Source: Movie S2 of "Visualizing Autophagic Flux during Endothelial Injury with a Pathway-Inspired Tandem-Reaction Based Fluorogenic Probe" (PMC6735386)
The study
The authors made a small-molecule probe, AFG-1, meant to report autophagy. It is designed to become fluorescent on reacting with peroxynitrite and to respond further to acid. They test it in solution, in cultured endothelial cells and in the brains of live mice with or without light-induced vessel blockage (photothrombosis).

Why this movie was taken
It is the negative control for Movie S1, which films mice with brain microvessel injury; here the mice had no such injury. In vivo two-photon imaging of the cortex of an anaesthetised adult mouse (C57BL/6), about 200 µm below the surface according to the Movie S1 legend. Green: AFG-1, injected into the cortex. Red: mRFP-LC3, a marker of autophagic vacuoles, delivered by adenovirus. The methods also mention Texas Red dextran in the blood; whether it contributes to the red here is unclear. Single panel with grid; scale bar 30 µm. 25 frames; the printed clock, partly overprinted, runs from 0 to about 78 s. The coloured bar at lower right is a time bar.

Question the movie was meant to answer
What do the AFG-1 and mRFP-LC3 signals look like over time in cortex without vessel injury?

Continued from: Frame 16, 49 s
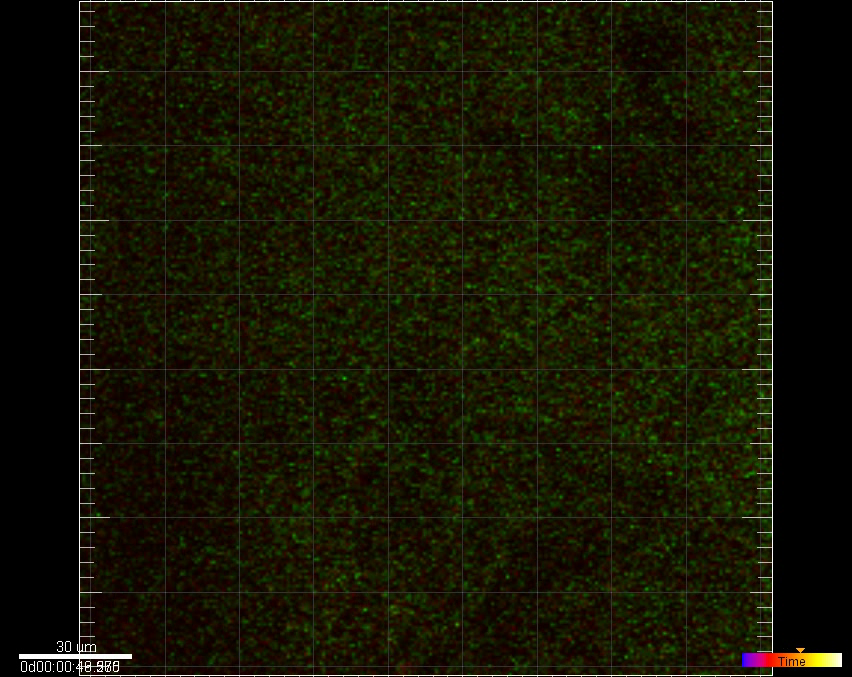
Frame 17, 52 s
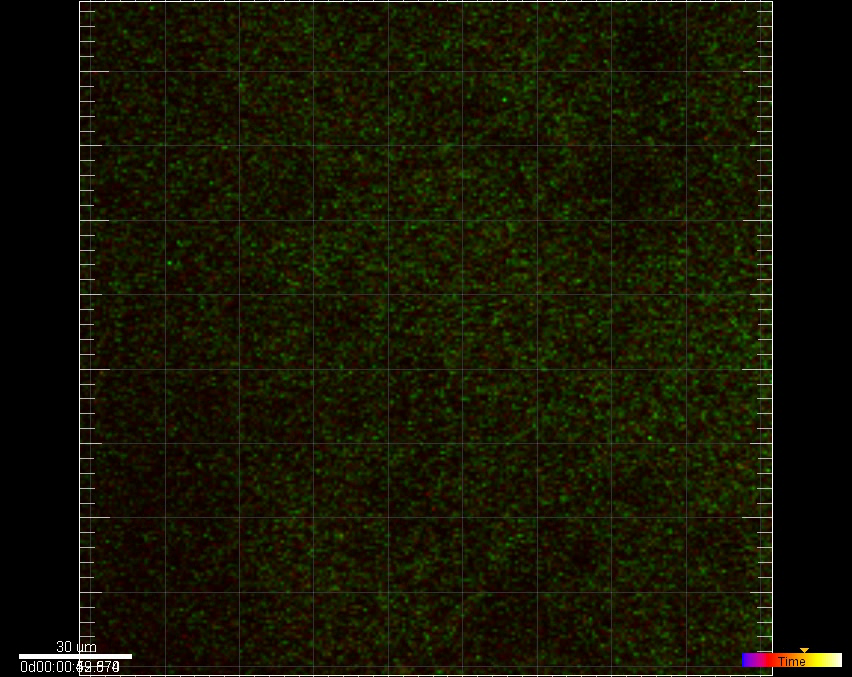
The uninjured cortex shows no autophagic response over these three seconds: AFG-1 stays within its usual flicker. The faint patch low in the tissue that carried both signals at 49 s is no longer distinct, so it cannot be told from chance overlap. The AFG-1 speck beside the dim edge area is gone too. Three compact specks stand out now, far from it and from one another. Two are new, but the third is the recurring granule on the side with stronger haze, which argues that it is a real small structure. A faint oblique AFG-1 streak has no clear counterpart at 49 s, so it does not yet identify a cell process.

Autophagosomes are known to take minutes to form and mature, so even a stressed cell might change little in 52 s. The more useful comparison with injured cortex is therefore the standing amount of signal, which reflects earlier chemistry and vesicle build-up. Here it amounts to a low haze and a few faint fixed spots, although weak marker expression or limited probe delivery could contribute.

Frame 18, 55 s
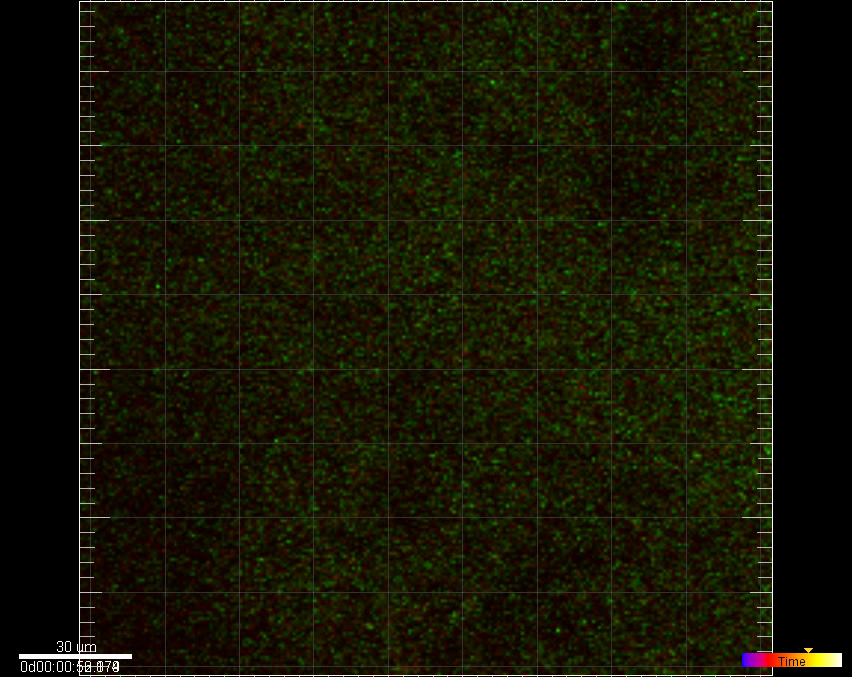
The uninjured cortex still shows no autophagic response over these three seconds: AFG-1 stays within its usual flicker. Two of the three compact AFG-1 specks and the faint oblique streak from 52 s are gone. The third site, the recurring granule, is weak in AFG-1 now but shows mRFP-LC3, and the central patch is also clear in mRFP-LC3, so both structures remain. Two new specks lie about 5–7 µm from old ones, but linking them would need roughly 2 µm/s, fast for an autophagosome, and the two shifts would point in different directions, so a shared tissue movement cannot explain them. For these, noise remains likeliest.

Peroxynitrite need not show as specks. If the reacted probe is free to diffuse, slow oxidation in the cytosol or extracellular space would raise the broad AFG-1 haze instead. That haze keeps its uneven pattern without clearly strengthening, and the dim areas persist, so the movie gives no sign of a diffuse response either, within the limits of probe delivery and sensitivity.

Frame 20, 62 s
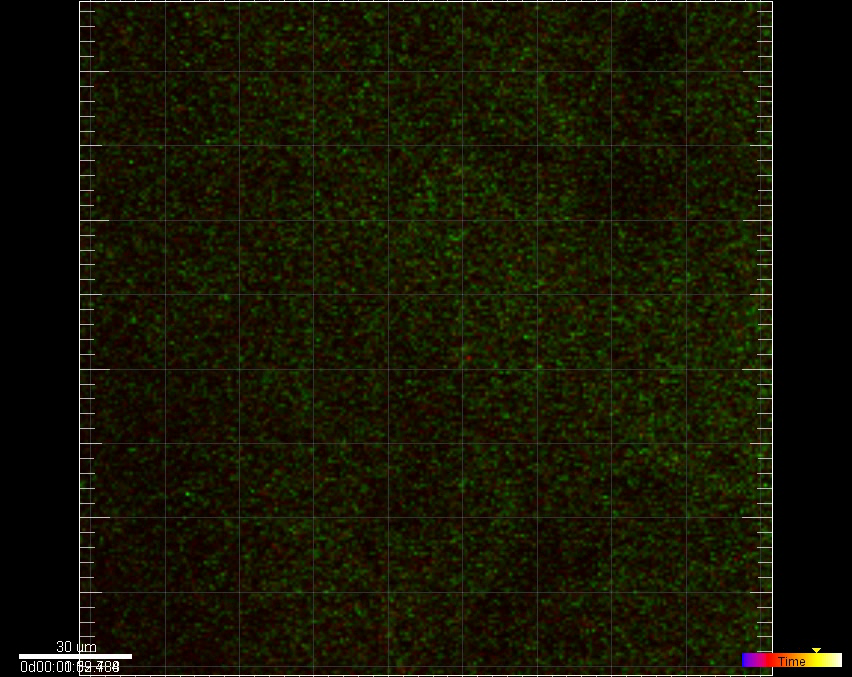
The uninjured cortex still shows no autophagic response over these seven seconds: the AFG-1 haze does not build up. The AFG-1 specks from 55 s are gone. New ones at 58 s, including a patch a few micrometres across on the side with stronger haze, have faded by 62 s, which is too brief for a settled autolysosome.

One sharp mRFP-LC3 speck now stands out near the middle of the tissue, without clear AFG-1. It lies only about 2.5 µm from the centre of the recurring central patch, which was distinct in mRFP-LC3 at 58 s. It could therefore belong to that structure, either as a brighter part of it or as noise added at its edge. An mRFP-LC3 spot need not carry AFG-1: an autophagosome is not yet acidic before it fuses with a lysosome, and it may meet no peroxynitrite. Overexpressed LC3 is also known to aggregate without autophagy. Persistence shows that the central patch is a structure, but does not say which of these it is.

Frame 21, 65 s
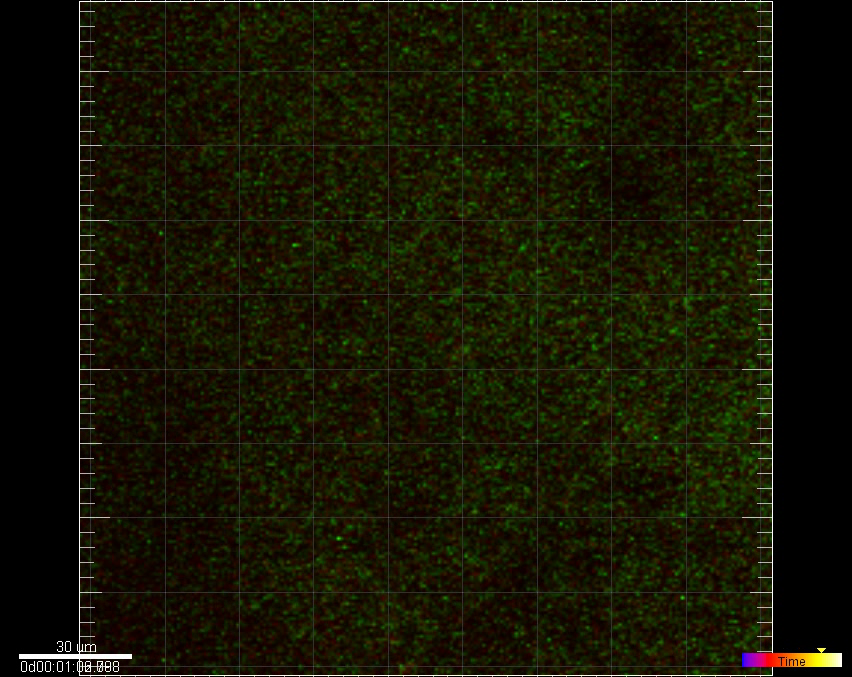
The uninjured cortex still shows no autophagic response over these three seconds. The sharp mRFP-LC3 speck at 62 s has gone, so its brightness was probably noise, but the central patch beside it remains in mRFP-LC3 with weaker AFG-1. That is how a settled lysosomal or autophagic structure, or an autofluorescent granule, would behave. The compact AFG-1 specks that stand out now were not in place at 62 s and lack clear mRFP-LC3.

Few vesicles need not mean little autophagy. In cultured neurons, autophagosomes are hard to see at rest yet accumulate when lysosomal digestion is blocked, because clearance normally keeps pace with formation. This control can therefore report only standing signal, not flux.

The AFG-1 haze looks slightly stronger toward one tissue edge, within earlier flicker, and the dim areas persist.

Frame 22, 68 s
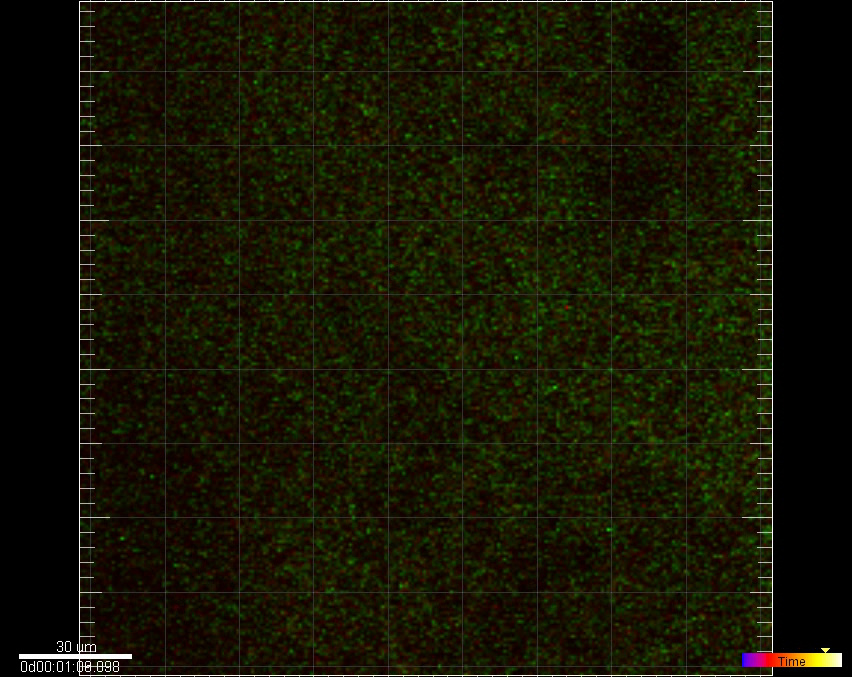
The uninjured cortex still shows no autophagic response over these three seconds, and the slightly stronger AFG-1 haze near one tissue edge at 65 s has not built further, so it was not the start of a peroxynitrite rise. The compact AFG-1 specks from 65 s are gone. The brightest new ones lie more than 20 µm from them, too far for vesicle transport, and a lone mRFP-LC3 speck has no matching AFG-1 and no distinct counterpart at 65 s.

The steady haze need not mean basal peroxynitrite. Unreacted probe may fluoresce weakly, and mitochondrial flavins are known to give brain tissue a faint green autofluorescence under two-photon excitation. Either could fill the neuropil and leave a vessel lumen or cell nucleus darker, which would suit the persistent dim patch near the tissue edge. Uninjured cortex without AFG-1 would be needed to separate probe signal from this background.

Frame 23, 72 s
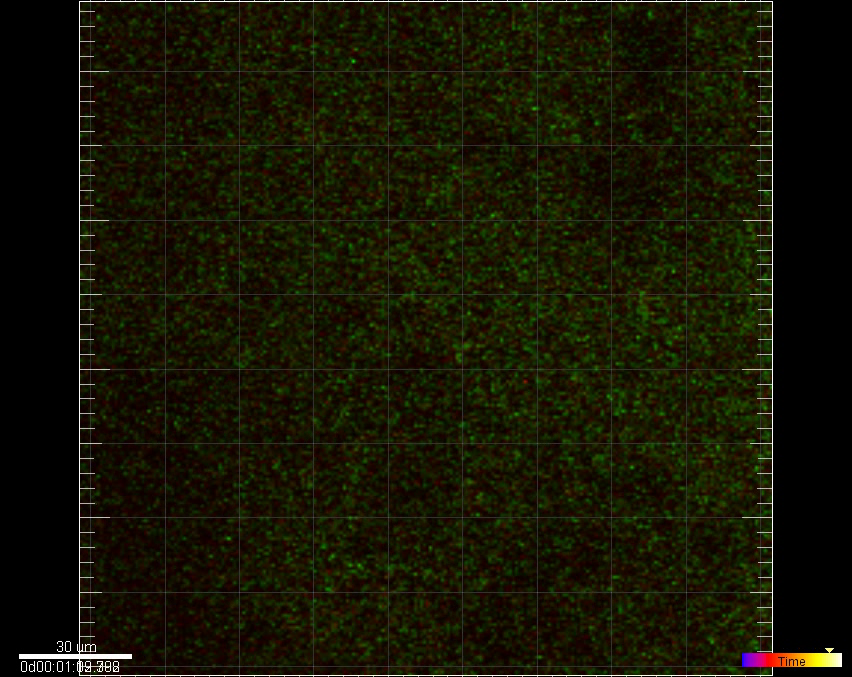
The uninjured cortex still shows no autophagic response over these four seconds. AFG-1 stays within its usual flicker, and its compact specks from 68 s are gone. The lone mRFP-LC3 speck is gone too, and a fainter new one lies more than 20 µm away, too far for vesicle transport. The central patch remains, now clearer in AFG-1.

A faint AFG-1 streak about 7–8 µm long stands out on the side with stronger haze. It lies on the third recurring patch, a site about 5 µm across that has been faintly raised in both signals through most of the movie, so it probably shows part of that structure with noise added. A microglial process could have a similar shape, but in other work these processes extend only a few micrometres per minute, so growth into view is unlikely.

The steady haze needs a caveat: photobleaching could offset slow probe oxidation, so a flat signal argues against a strong peroxynitrite burst better than against low, continuous production.

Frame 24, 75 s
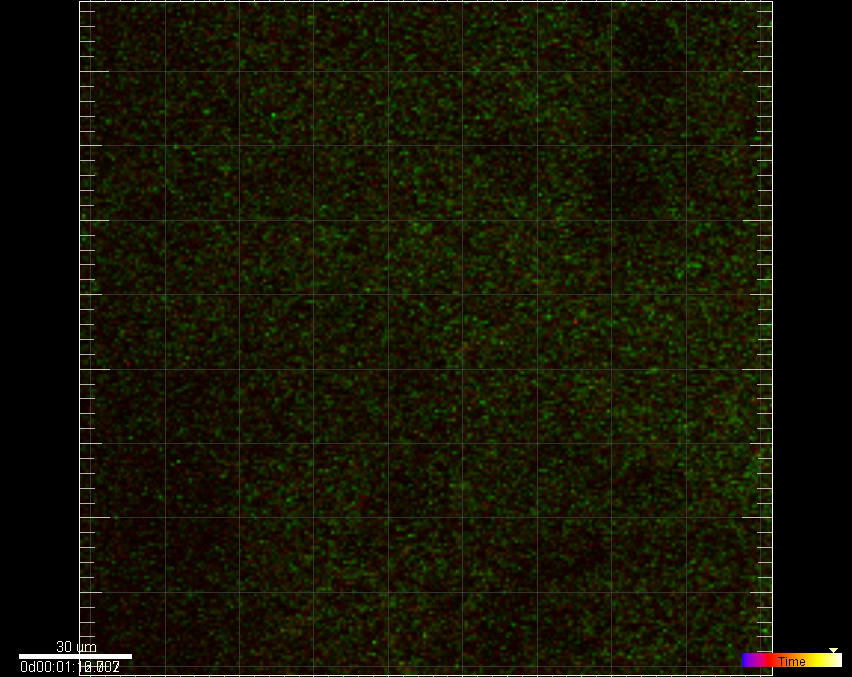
The uninjured cortex still shows no autophagic response over these three seconds. The faint AFG-1 streak from 72 s is no longer distinct, and the patch it lay on is weak in both signals in this frame, so the streak gives no support for a microglial process, which would not normally retract that far so quickly. The central patch is still present in both signals. A small cluster of AFG-1 specks now stands out roughly 14 µm from the streak, too far for vesicle transport and without matching mRFP-LC3. A lone mRFP-LC3 speck also stands out, about 20 µm from the one at 72 s. Linking them would need more than 6 µm/s, so they are probably unrelated noise.

Anaesthesia may contribute to the quiet. Neuronal nitric oxide synthase is activated by calcium entering through NMDA receptors, so less synaptic drive could leave less nitric oxide to form peroxynitrite. The movie does not measure this. The AFG-1 haze has not clearly strengthened and the dim areas persist, so no burst of oxidative stress is evident.

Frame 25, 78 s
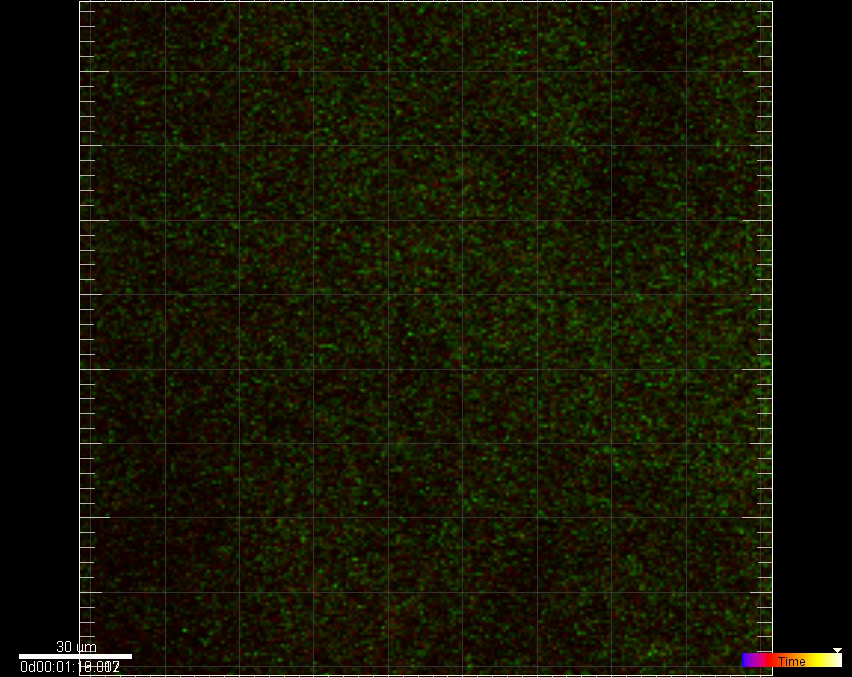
The uninjured cortex ends the movie as it began, with no visible autophagic response. The AFG-1 cluster and the lone mRFP-LC3 speck from 75 s are both gone, and the specks and short AFG-1 dash that stand out now lack distinct counterparts at 75 s. The AFG-1 haze remains stronger on the same side, and the dim areas persist.

Over 78 s, the brightest specks came and went like noise, but three fainter spots held their places with both signals: the central patch, the compact granule and the third patch. They neither multiplied nor grew, which fits low peroxynitrite and a few standing autophagic or lysosomal structures. It also fits autofluorescent lysosomal residue. The movie cannot show that AFG-1 and functional mRFP-LC3 were present in responsive cells. A peroxynitrite donor could test the probe here, and blocking lysosomal digestion could test whether mRFP-LC3 puncta can accumulate.

Anaesthesia, which I raised at 75 s, could lower the baseline, but would not by itself explain a difference from injured mice if they were anaesthetised the same way.

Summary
In this uninjured cortex, neither marker shows an autophagic response that develops between 0 and 78 s. In healthy brain, antioxidant defences keep superoxide and therefore peroxynitrite scarce, and lysosomes clear autophagosomes about as fast as they form, so AFG-1 should stay dim and mRFP-LC3 mostly diffuse. AFG-1 gives a low, uneven haze whose mean changes by only about 2%, and mRFP-LC3 by about 3%. The brightest specks, such as the AFG-1 specks at 0 s and the mRFP-LC3 speck at 16 s, are gone in the next new view and are probably noise; the frame at 6 s repeats the image from 0 s. Three fainter spots do persist with both signals: a patch near the middle of the tissue (clear at 42 s), a granule about 2 µm across (29, 52 s) and a patch about 5 µm across (20, 72 s). They could be basal autolysosome clusters or autofluorescent lysosomal residue. Dim areas and a faint oblique line also hold their places, so large sideways drift is unlikely. Autophagosomes usually take minutes to form and mature, so 78 s reports standing signal better than flux.

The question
Without vessel injury, both signals stay low and steady, with a few faint fixed spots rather than none. Movie S1, from injured cortex, shows dozens of bright, lasting puncta carrying both signals in a smaller field (about 115 µm wide against 182 µm), so the qualitative contrast is strong. The two movies are not displayed alike: here the background is much brighter and even noise reaches full brightness, so intensities cannot be compared directly. Whether autophagy is truly low is only partly answered. No mRFP-LC3-filled cell appears and probe delivery is unverified, so weak expression or too little probe would look the same. Photobleaching could also hide slow probe oxidation. A quantitative comparison requires matched depth, zoom, laser power, gain and display settings.

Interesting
1. Three faint spots carry both signals at fixed places throughout. Each is above its surroundings in nearly every independent frame in both channels, so I am confident they are structures, but not what they are. Lipofuscin emits across both channels, and about 40% of cortical neurons in C57BL/6 mice were reported autofluorescent at 3 months [PMC10067636]. Imaging before probe and virus, spectral unmixing and a lysosomal marker would decide.

2. Several dim areas persist, the clearest about 16 by 22 µm near the tissue edge with AFG-1 at about half the level around it. A narrow oblique line about 25 µm long borders a dim band in the lower tissue. These could be vessels with their walls, or somata excluding the haze. I am confident they persist, but not of their identity. Dextran in the blood, a nuclear or neuronal label and a z-stack would decide.

3. No soma or process shows the diffuse mRFP-LC3 glow expected of an expressing cell, and the averaged mRFP-LC3 channel follows the fine pattern of AFG-1. Bleed-through or shared autofluorescence may therefore supply much of its signal. I am moderately sure expression is weak here. Anti-RFP staining and single-label controls would test this, and blocking lysosomal digestion would show whether puncta can accumulate.

